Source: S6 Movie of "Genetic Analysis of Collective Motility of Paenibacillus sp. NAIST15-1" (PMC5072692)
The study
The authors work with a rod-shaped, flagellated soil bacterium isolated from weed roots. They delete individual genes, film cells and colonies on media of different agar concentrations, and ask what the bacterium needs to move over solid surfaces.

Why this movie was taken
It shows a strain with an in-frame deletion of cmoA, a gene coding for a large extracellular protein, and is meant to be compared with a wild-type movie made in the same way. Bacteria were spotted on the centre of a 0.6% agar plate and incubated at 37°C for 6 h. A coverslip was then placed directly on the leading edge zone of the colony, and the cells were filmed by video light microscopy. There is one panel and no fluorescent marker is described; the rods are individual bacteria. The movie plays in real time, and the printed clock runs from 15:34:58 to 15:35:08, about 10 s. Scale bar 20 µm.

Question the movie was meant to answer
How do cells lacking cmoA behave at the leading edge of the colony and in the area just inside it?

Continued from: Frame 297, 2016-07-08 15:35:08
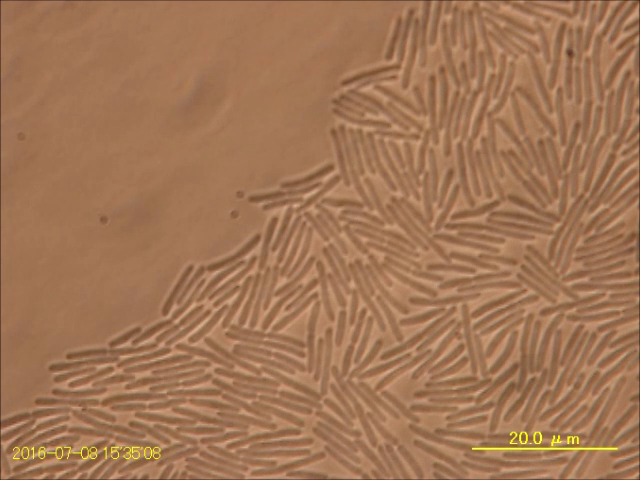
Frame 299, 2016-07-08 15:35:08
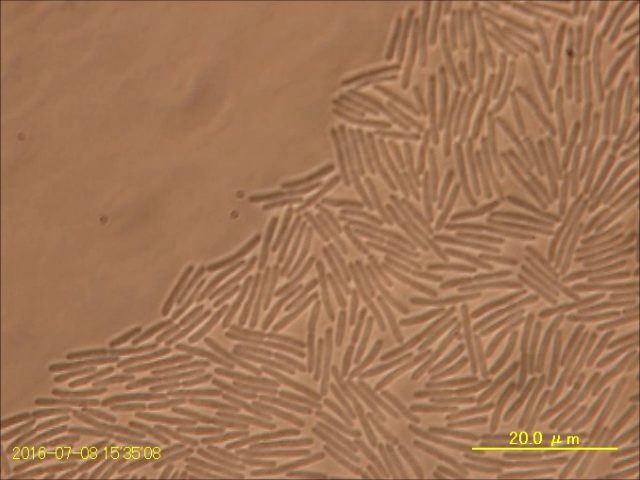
The mutant cells show no clear movement over this last step, and the step is too short for that to mean they have stopped. Judging from the roughly 10 s clip, it probably lasts less than a tenth of a second, so rods sliding at the 2 to 4 µm per second seen earlier would shift by only a few tenths of a micrometre. The oblique bundle, the flat packets around it and the open space at its end all keep their arrangement, and any smaller shifts cannot be told from frame-to-frame flicker.

The rim and jutting packets also hold their places, and the agar beyond stays empty. The clip therefore ends with the same contrast: cells lacking CmoA rearrange locally inside the sheet, probably with flagellar thrust, but the front does not advance. Whether the missing protein or the coverslip confines the edge still depends on the wild-type movie.

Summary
Rod-shaped cells lacking CmoA form a crowded sheet, mostly one cell thick, at the colony margin. In other swarming bacteria, flagella propel cells through a thin fluid film and aligned cells travel as rafts that advance the edge. Here inner rods slide, pivot and swap packets throughout, from 15:34:58 to 15:35:08. Typical moving rods cover about 1–4 µm per second; the fastest, at 15:35:04, slides 4–5 µm in half a second. One rod swings out of a flat packet and joins a fan-shaped one (15:35:00–15:35:01). Groups a few cells wide sometimes slide together (15:35:03–15:35:06), but no sustained raft forms. Neighbouring rods move along different axes, and far faster than growth allows, so flagellar thrust is likely, with shoving or local flow contributing; contact probably realigns rods. Most rim rods stay put and the agar beyond stays empty. The rim is not wholly locked: one rod slips outward by up to 3.7 µm into a marginal notch and ends about 3 µm out, while another withdraws about 2 µm by 15:35:00.

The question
The movie clearly describes this field for about 10 s. At the leading edge, most mutant cells hold their places and the front does not advance; apart from the two slips above, the jutting packets match at 15:34:58 and 15:35:08. Just inside, movement is slight; deeper, cells rearrange continually but locally. Loss of CmoA therefore does not abolish movement here. Two companion movies of the study help. Wild-type cells filmed the same way lie scattered over open agar, singly and in small loose rafts, many moving at about 2 µm per second, so a coverslip alone need not hold cells in a packed sheet with a fixed rim. And cmoA mutant cells flooded with water swim vigorously, at up to 10 µm per second or more, so their flagella work and wetness is probably what is missing. This movie does not show how CmoA would provide it: wetting, adhesion and film thickness are not reported, and one field per strain is few.

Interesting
1. Mobility rises with distance from the rim. The fastest tenth of the layer moves at about 0.2 µm per second within 4 µm of the edge, 0.4–0.5 at 4–15 µm, 1 at 15–25 µm and 1.5 deeper. The film may thin toward the edge. I am confident of the trend, unsure of the cause. Test by measuring film thickness against depth, and by adding surfactant, water or purified CmoA without a coverslip.

2. Marginal rods slip both outward and inward without net advance (compare 15:34:58 with 15:35:05). Rim cells may be confined by a fluid boundary rather than glued to agar. The slips are real; the interpretation is a guess. Test by lowering surface tension, or by tracking flagella-less double mutants, which would show whether thrust drives the slips.

3. A darker patch in an upright packet persists from 15:34:58 to 15:35:08 while rods slide there. Some cells probably overlap, which may relieve crowding or precede a second layer. Moderately sure; focus could mislead. Test with confocal stacks of membrane-stained cells, with and without a coverslip.

